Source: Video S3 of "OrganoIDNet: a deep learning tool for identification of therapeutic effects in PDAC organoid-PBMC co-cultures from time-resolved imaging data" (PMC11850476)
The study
The authors grow organoids from human and mouse pancreatic ductal adenocarcinoma (PDAC) in Matrigel, image them live without dyes, and use a deep-learning program to outline organoids and measure their number, size, shape and brightness during chemotherapy or immunotherapy.

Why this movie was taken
It belongs to the chemotherapy tests. Patient-derived human organoids, seeded as single cells and grown for 3 days, are treated with 380 nM gemcitabine; no immune cells are mentioned for this movie. It is a single bright-field/phase-contrast panel (Incucyte) with computed colour masks, not fluorescence. Mask colour gives the size class: blue, tiny; orange, small; green, medium; red, large; purple, huge. Class limits are percentiles of the combined organoid areas. The caption gives 100 h; the methods give one image every 4 h, which does not exactly fit the 23 frames, and no clock is printed. Scale bar 200 µm (printed "uM").

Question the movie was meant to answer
Do organoids of different sizes behave differently over time under gemcitabine, and if so, how?

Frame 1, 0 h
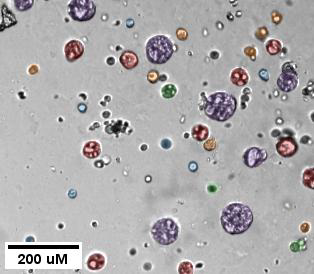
Each masked body is an organoid: a ball of human pancreatic cancer cells held in Matrigel, whose laminin-rich matrix supports survival, division and epithelial polarity, often around a fluid-filled lumen. The cultures were seeded as single cells three days ago, so the size classes probably reflect how well each founder proliferated, with some contribution from cells that clumped or fused.

Gemcitabine enters cells through nucleoside transporters and is phosphorylated by deoxycytidine kinase. Its products deplete deoxynucleotides and stall DNA synthesis, so it mainly hits cells passing through S phase. Death usually follows only after many hours, and the movie asks whether that response depends on organoid size.

At the start, the population is already uneven. Huge organoids reach roughly 80–90 µm, large ones about 50–60 µm, and the tiny ones, near 25 µm, may be only one or a few cells. Most larger organoids have smooth, sharp borders, suggesting cohesive epithelium. Their mottled interiors could be packed cells, vacuoles or small lumens, which transmitted light cannot separate. Dark, unmasked bodies and a granular cluster lie between them, probably dead or non-growing cells left from seeding; such material also abuts a few huge organoids. This death likely predates any drug effect, making it the baseline.

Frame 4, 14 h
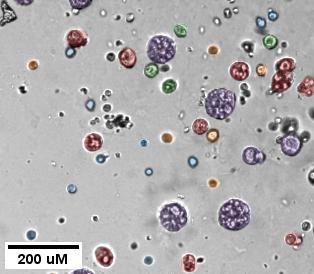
The organoids survive this first stretch of gemcitabine largely intact, as expected if the drug is still stalling S-phase cells without yet killing many. The huge organoids keep nearly the same diameter and mostly cohesive edges, while their bright internal compartments repeatedly rearrange, probably through cell movement, changing vacuoles or lumens, or rotation. One also shifts about 30 µm relative to nearby debris, either by cell traction or by gel movement.

The clearest departures are local. One small organoid turns dark between 5 and 9 h and stays dark, possibly dying, though a focus change could contribute. Near it, a huge organoid touching a granular body becomes angular and lobed by 14 h, suggesting remodelling or early loss of cohesion. Two small organoids hold a higher size class from 5 h, consistent with slight growth, but many other class changes reverse.

A correction: being unmasked does not mark death, since several unmasked bodies gain masks without visibly changing.

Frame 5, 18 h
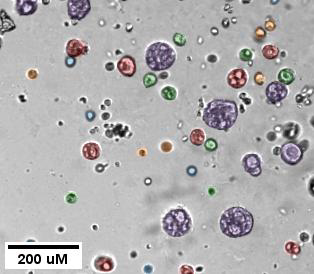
Organoids across the size range are still reshaping rather than collapsing, so their cells probably keep working adhesion and contractility while gemcitabine stalls S phase. The two-lobed huge organoid swings its side lobe most of a quarter turn, supporting rotation or cells migrating around the body. In the group near it, a lobed lower partner rounds into a single body of about 60 µm, consistent with surface-tension-like compaction. The central huge organoid becomes broader and more polygonal, and a medium one beside another huge organoid draws out a point; either could reflect uneven traction or early loss of cohesion.

No organoid clearly breaks down. The large-class mask at the field's edge is gone, but the same dark and bright bodies already lay there at 0–9 h, so the mask had briefly covered old debris rather than an organoid that then fragmented. The small organoid that darkened by 9 h again looks much as it did at 5 h, which weakens the case that it was dying.

A correction: the earlier upward class changes are weak evidence of growth, since a dark body about 25 µm wide is now classed medium while a visibly larger neighbour remains small.

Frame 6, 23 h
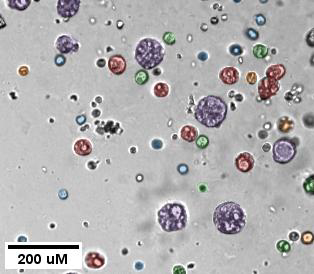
The organoids still remodel actively about a day into gemcitabine, with no broad collapse in any size class; stalled DNA synthesis need not stop the actomyosin contraction and adhesion that shape them. The central huge organoid, polygonal at 18 h, is nearly circular again and about 90 µm across, which argues against progressive loss of cohesion there. The two-lobed huge organoid now shows one scalloped body of about 55 µm: its side lobe has either been absorbed or rotated out of view. In the touching pair, the upper partner elongates while the lower one splits by a cleft, perhaps through rotation, rearrangement or early dissociation. One lower huge organoid moves about 14 µm relative to its neighbours, so this is not gel drift alone.

Many small organoids drop a class with little change in size, so this is not evidence of selective shrinkage.

A correction: the lower partner's rounding at 18 h was not lasting compaction, and may have been a different view of a lobed body.

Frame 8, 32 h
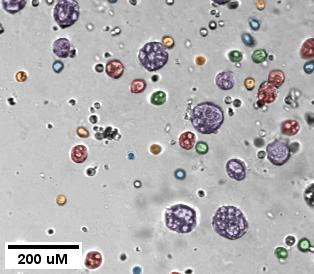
Some of the bigger organoids still show clear mechanical activity beyond a day of gemcitabine, as expected if S-phase arrest leaves adhesion and actomyosin working. The left of the two lower huge organoids advances steadily, narrowing the gap to its partner from about 70 to 45 µm. The upper central one moves about 20 µm relative to nearby debris and meets a small neighbour. Both lower organoids also widen slightly, from about 87 to 90 and 95 to 100 µm, perhaps through residual growth, cell enlargement or flattening. Tiny dark bodies mostly stay put and keep their size.

The scalloped organoid becomes a smooth oval, supporting reorganisation rather than dissociation. The huge one beside the out-of-focus bodies loses its sharply bounded bright interior but also widens, from about 57 µm at 0 h to about 70 µm. Widening argues against lumen collapse; fluid filling a lumen while the body leaves focus fits better. In the touching pair, the lower partner turns rough. The dark body at its end is not shed material, because it has lain at that spot since the start.

A correction: "huge" does not mean only 80–90 µm, since bodies near 55 µm now enter that class without clear enlargement.

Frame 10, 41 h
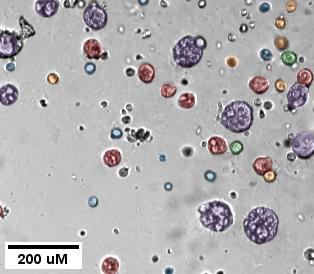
The larger organoids still migrate and change shape at about 41 h, so gemcitabine has not stopped their adhesion and probably contractile machinery. The whole field shifts by about 90 µm, so organoids entering or leaving at the edges are not births or deaths. Relative to fixed debris, the left lower huge organoid keeps advancing, narrowing the gap from about 45 to 30 µm. The one beside the out-of-focus bodies moves about 30 µm and now abuts one of them. The upper central organoid moves about 20 µm onto its small neighbour, which barely moves; this could be early fusion or overlap in depth.

The smooth oval organoid shows a granular bulge at 36 h and a round body about 30 µm wide at 41 h, suggesting extrusion, budding or a lobe rotating back into view. The touching pair's lower partner regains a smoother edge, weakening the case for progressive shedding.

A correction: the oval's smoothness at 32 h was not lasting reorganisation, and its earlier side lobe may have been hidden rather than absorbed.

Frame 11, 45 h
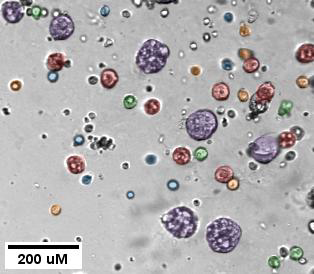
The clearest candidate for breakdown appears at about 45 h, in the long-followed touching pair. The lower partner loses its huge-class mask and smooth edge, leaving a coarse, granular body, while the upper partner lies partly over it. This suggests cells detaching and dying, perhaps after prolonged replication stress, though focus and overlap could exaggerate the change and gemcitabine cannot be named as the cause without an untreated control. The dark material at its end is stationary debris present since 0 h, so it adds nothing to that case.

The huge organoid beside the out-of-focus bodies continues the opposite course: it is now pale, smooth and about 80 µm wide, up from about 57 µm at 0 h, probably because fluid is inflating a lumen.

Other organoids keep moving after allowing for another field shift of about 107 µm. The upper central one now shares an almost continuous outline with its small neighbour, strengthening the case for fusion over simple contact. The notched organoid below it rounds up, shrinks from about 36 to 31 µm and separates from its partner, by compaction, rotation or cell loss.

A correction: the lower partner's smoother edge at 41 h was not a lasting recovery.

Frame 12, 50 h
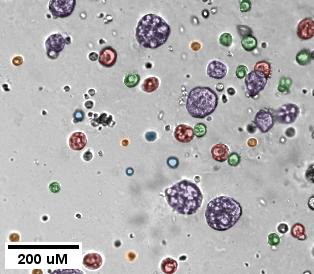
One organoid deflates abruptly at about 50 h. The huge organoid beside the out-of-focus bodies had widened from about 57 µm at 0 h to about 80 µm at 45 h while its interior cleared; in one interval it becomes a textured, jagged body of about 55 by 65 µm. Slow inflation followed by sudden shrinkage fits a lumen that filled and then leaked, as seen in healthy and tumour-derived pancreatic and bile-duct organoids without drug (PMC7903752). It is therefore not by itself a sign of gemcitabine damage, and refocusing could contribute.

Elsewhere the organoids still pull on the matrix and on each other. Relative to stationary debris, the lower left huge organoid advances about 12 µm, narrowing the gap to its partner from roughly 25 to 14 µm. It has also grown steadily, from about 80 µm at 0 h to about 100 µm, so its volume has nearly doubled; proliferation, cell enlargement or fluid could do this, while an isolated large organoid stays near 50 µm. The upper central organoid becomes one nearly circular body about 100 µm wide without its side bulge, by fusion with its small neighbour or because rotation hides it.

A correction: the touching pair's lower partner again looks compact and regains its huge-class mask, so its breakdown at 45 h is doubtful.

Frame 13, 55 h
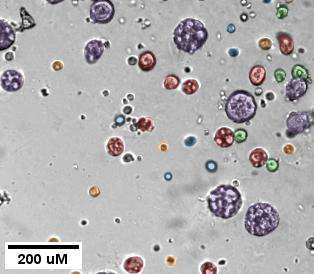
The organoids remain mostly cohesive at 55 h, so gemcitabine has still caused no widespread breakdown in any size class. Relative to stationary debris, the two lower huge organoids have stopped converging, with roughly 15 µm still between them. The left one loses its side bulge and rounds up at an unchanged size of about 100 µm, probably through cortical tension and cell-cell adhesion, or because the bulge rotated from view. Being close has therefore not led to visible fusion.

The organoid that deflated by 50 h has recovered little: it is about 60–68 µm across, well short of its 80 µm at 45 h, and overlap with its dark neighbour may broaden that outline. It is still one body with a definite border, which favours an emptied lumen over dissociation.

A medium organoid and the blurred body beside it now form one comma-shaped profile, either early fusion or overlap in depth. Its promotion to large is not clear evidence of proliferation. Likewise, the old granular cluster gains a large-organoid mask, so probable dead material can enter the size counts.

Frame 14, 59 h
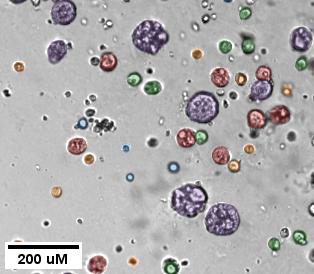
Most organoids are still cohesive and mobile at about 59 h, so cell adhesion, and probably contractility, continue despite gemcitabine. Allowing for another field shift of about 105 µm, the two lower huge organoids approach again, the gap between them closing from about 15 to 6 µm, and the left one shows larger bright compartments that could be merging lumens or vacuoles. The upper central organoid bulges sideways again, either from new reshaping or because its small neighbour was hidden by rotation, which weakens the case for complete fusion.

The organoid that deflated by 50 h now has a smooth, sharp border and is about 53 µm wide, close to its size at 0 h. Its epithelium has therefore probably closed around a smaller lumen, rather than dying after the collapse, though focus could contribute. The touching pair's lower partner is also smooth, arguing against irreversible breakdown. The old granular cluster looks looser and loses its mask, consistent with crumbling dead material.

A correction: the lower pair had not stopped converging, and the comma-shaped profile was probably overlap, since its rounded organoid is now distinct from the blurred body.

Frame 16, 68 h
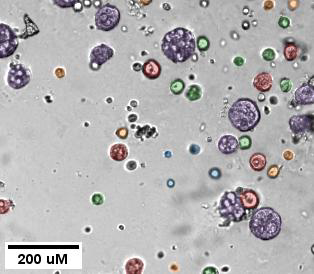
The left organoid of the lower huge pair reorganises sharply at 64–68 h. Its bright, sharply bounded edge compartment swells outward by 64 h, and by 68 h a separately bounded round body about 55 µm wide sits there, while the remaining organoid, about 70–75 µm wide, has a ragged border and loose material at its base. Organoid and lobe together still span about 110 µm, as at 64 h, so the mass has mainly been partitioned rather than lost. A fluid-filled lobe may have pinched off as adhesion weakened, though an incompletely fused or hidden neighbour could also be emerging. Its equally large partner stays round, so size alone does not decide the outcome.

The organoid that deflated by 50 h starts to look injured: bright vesicles gather along its lower edge at 64 h and more lie there at 68 h, consistent with cells being shed.

The upper central organoid moves about 35–38 µm relative to debris, while its side bulge stays still and emerges as a distinct body of about 38 µm. An elongated huge organoid also gains a bright knob at one end.

A correction: the upper central organoid had overlapped or adhered to its small neighbour, not fully fused with it.

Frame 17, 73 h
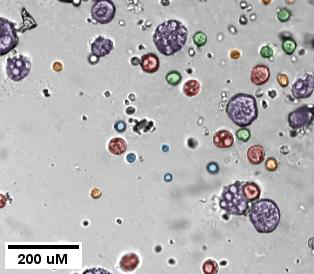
The left organoid of the lower pair holds together at 73 h rather than continuing to fall apart, so its cells probably retain enough adhesion to re-form a rounded mass. It broadens from about 75 to 80 µm, and several round bright compartments, probably vacuoles or small lumens, fill it. Some injury persists: the flake at its base is now a compact dark body and granules remain along its outer edge. The bright body beside it stays distinct, about 50 µm wide, and both shift 10–15 µm the same way relative to debris, suggesting that they are still attached. The equally large partner now appears to touch them, without any sign of fusion.

Migration also breaks contacts: the upper central organoid travels another 20 µm or so, opening a gap of about 15 µm from its stationary neighbour. Another organoid stays near 57 µm but replaces many fine bright spots with a few large ones, consistent with merging vacuoles or lumens, or rotation. Its drop from huge to large is therefore not shrinkage.

A correction: the elongated organoid's bright knob is probably a separate neighbour, since it stays still while the organoid, now scalloped, moves.

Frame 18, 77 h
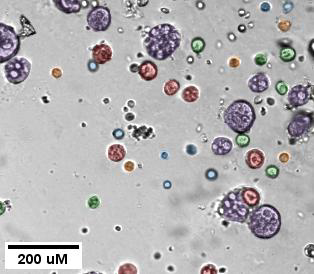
The organoids still migrate and remodel at 77 h, so gemcitabine has not shut down adhesion or, probably, contractility, even in the largest. The upper central organoid moves another 19 µm or so relative to debris, widening the gap to its stationary neighbour from about 15 to 29 µm. The granular bodies at its leading side were already there, so it has run into them rather than shed them.

Bright compartments become more conspicuous in organoids of different sizes: one far from the lower pair replaces several spots with two large ones, consistent with vacuoles or lumens merging, or rotation. The scalloped organoid rounds up, narrowing from about 65 to 57 µm, by compaction or cell loss. Its bright neighbour stays put and gains its own mask, supporting a separate body.

One organoid returns to the huge class at an unchanged 58 µm, so neither switch measured growth.

A correction: the left organoid of the lower pair is wedge-shaped with loose granules along its outer edge, so its rounded recovery was incomplete.

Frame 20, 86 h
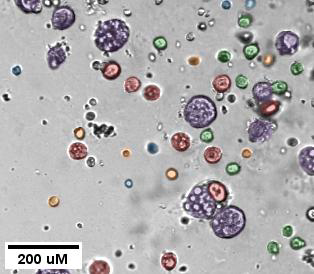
Breakdown and active remodelling now run side by side at 82–86 h, consistent with gemcitabine injury accumulating unevenly, although an untreated control would be needed to assign the cause. The huge organoid beside the out-of-focus bodies, with vesicles along its lower edge since 64–68 h, loosens further. At 82 h a compact core of about 50 µm still sits among them; by 86 h granules cover its face and border and the ragged body is about 75 µm across. A persistent, growing fringe makes cell shedding more likely than focus.

A roughly 55 µm organoid in the upper left is also ragged by 82 h. By 86 h it has moved onto its small neighbour, with granular bodies at its trailing side. Its promotion to huge probably comes from one mask covering both bodies, not growth.

Meanwhile, the upper central organoid travels another 37 µm or so, widening its gap from about 29 to 67 µm while staying near 100 µm wide, so large size does not preclude sustained motility. It uncovers a patch of fine granules on ground that was clear before it passed, probably shed material or remodelled matrix.

A correction: the lower pair's left organoid is rounder again, with conspicuous round compartments, so its wedge shape was not progressive collapse.

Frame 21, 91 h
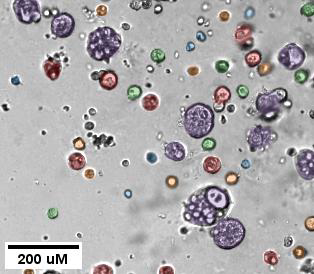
The organoids still move and change shape at 91 h, while injury persists in a few of them. The upper central organoid travels another 20 µm or so relative to debris, and a pointed tail now trails to a granule that has itself shifted slightly the same way, suggesting that the organoid is tugging on attached material. The ragged upper-left organoid draws about 12 µm away from granules that stay behind and becomes darker and more compact, consistent with cell loss and condensation, or defocus. Another huge organoid keeps its frayed border, making a momentary focus effect less likely.

In the lower pair, the bright, sharply walled body widens from about 54 to 66 µm, perhaps by fluid entering a lumen or by rotation. Its partner's interior becomes finely granular. In the right-hand group, one mask now spans several bodies, so its size does not measure growth.

A correction: the body that emerged at 68 h and its organoid lie within one pale outer rim, traceable since about 82 h, so it may be an attached cystic lobe that never fully separated.

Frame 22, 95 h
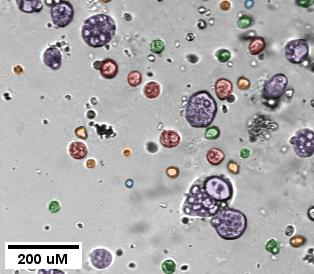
The strongest case for death of a whole organoid comes at 95 h. The frayed huge organoid in the right-hand half, fringed by vesicles since 64–68 h and ragged all over by 86 h, no longer has a cohesive body and is a loose heap of granules and vesicle-like bodies, still about 80 µm across. After this progression, its cells have probably lost adhesion and are dying, consistent with late gemcitabine injury. Its mask is lost, so the huge class drops a member without any shrinkage.

Others keep remodelling. The upper central organoid moves another 20 µm or so relative to debris and pulls free of the granule at its tail. In the lower pair, the cystic lobe widens from about 66 to 75 µm, as expected if fluid is still entering, while its partner narrows around crowded bright compartments. The multi-body group on the right now shows a smooth oval organoid, with granular material beside it.

A correction: the upper-left organoid is paler and smooth-edged again at similar size, so its darkening at 91 h was probably not condensation.

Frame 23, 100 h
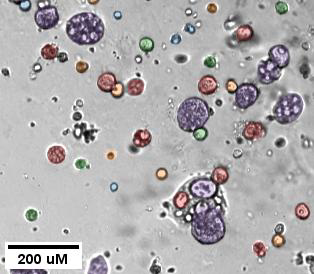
Organoids across the field change position and shape far more between the last two frames than in any earlier interval, which probably means that more time has passed than the labels suggest rather than a burst of activity. The scene differs from 95 h about as much as earlier frames roughly eight to eleven intervals apart. Against stationary debris, several organoids have moved 40 µm or more, and even the large organoid near the granular cluster, stationary until now, has shifted about 20 µm. One mid-sized organoid has left its dark companion and met a smaller neighbour. Many cells are therefore still alive and motile.

The lower trio changes most. The vacuole-filled organoid is no longer a coherent mass; a body of about 45 µm and loose, refractile vesicles lie near its place, consistent with lost adhesion and late gemcitabine injury. The round partner has moved in and lengthened, with bright compartments at its near end, so it may instead have merged with or covered part of that organoid. The cystic lobe persists as an oval, and another organoid of about 48 µm joins the cluster.

A correction: the heap called dead at 95 h now contains a denser, rounded body of about 60 µm beside leftover granules, so surviving cells may have re-compacted, or focus may have exaggerated its collapse.

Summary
Human PDAC cells form cohesive epithelial balls in Matrigel. Gemcitabine stalls DNA synthesis, mainly in S phase, so adhesion and contraction can outlast it. Organoids of all size classes were present at 0 h. Through about 59 h they mostly stayed cohesive while larger ones rounded, lobed, migrated and touched neighbours. Some huge organoids kept enlarging: the left lower one from about 80 to 102 µm by 59 h, roughly doubling its volume, and the upper central one from about 84 to 101 µm. Proliferation, cell enlargement or fluid could each explain this. One organoid inflated from about 57 to 80 µm by 45 h, then deflated to about 55 µm within one frame. From 64–68 h injury looked more convincing. The left lower organoid gained a bright cystic lobe and loose material, and at 100 h no longer formed a coherent mass. The organoid that had deflated gathered vesicles from 64–68 h, frayed all over by 86 h and resembled a heap at 95 h, but a rounded body was present there at 100 h. Many organoids survived to the end.

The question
Partly. Size went with behaviour. Tiny bodies mostly stayed put and changed little (0, 55, 95 h), whereas several huge organoids migrated, widened or broke up (55, 77, 95, 100 h). Size did not fix the outcome: the right lower and central huge organoids stayed near 95–105 µm through 95 h, and one large organoid near the granular cluster kept its roughly 50 µm width throughout, and its place until 95 h. The authors' caption reports more tiny and fewer huge organoids over time, but this field does not show it clearly: tiny masks go from 6 to 5 and huge masks from 8 to 9 between the first and last frames. Counts are weak evidence anyway, because bodies switch class without changing size, masks sometimes span several bodies or debris, and organoids cross the field edge. The paper's separate untreated movie (a different culture set-up, so not a matched control) shows its largest organoid growing from about 110 to over 200 µm while organoids move and shed granules. Movement and shedding are therefore not specific to gemcitabine, and slower growth here is suggestive only. The final frame probably follows a longer gap.

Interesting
1. Some huge organoids migrate far under the drug. The upper central one moved about 20 µm per frame, nearly 150 µm from 59 to 95 h, or about 4 µm/h by the labels, and uncovered a lasting patch of fine granules on ground that had been clear (86–95 h). Chick gut organoids can move at 10–20 µm/h without drug (PMC6514079). Collective traction is likely; the patch could be shed material or remodelled matrix. I am confident of the movement, not its cause. Matrix imaging with actomyosin or protease inhibitors, with and without drug, would test it.

2. Bright compartments enlarge before one organoid breaks up (64–100 h), and its cystic lobe widens from about 54 to 75 µm (86–95 h). In mouse PDAC organoids clear lumens swell by taking in fluid, typically near 700–800 µm² a day (PMC11269295); this lobe widens several times faster, so rotation, flattening or stress vacuolation may contribute. Confidence is moderate. Confocal imaging with apical, lysosomal and death markers, plus a blocker of fluid transport, could separate these.

3. A thin pale rim encloses the left lower organoid and its lobe from about 82 h, and at 100 h it is an angular outline with concave edges around the whole cluster. It may be a spread cell sheet under tension, or strained matrix joining the organoids. I am fairly confident that the rim is real, since it recurs in several frames, but not of what it is. Membrane and actin labels, matrix imaging and laser cutting would test it.

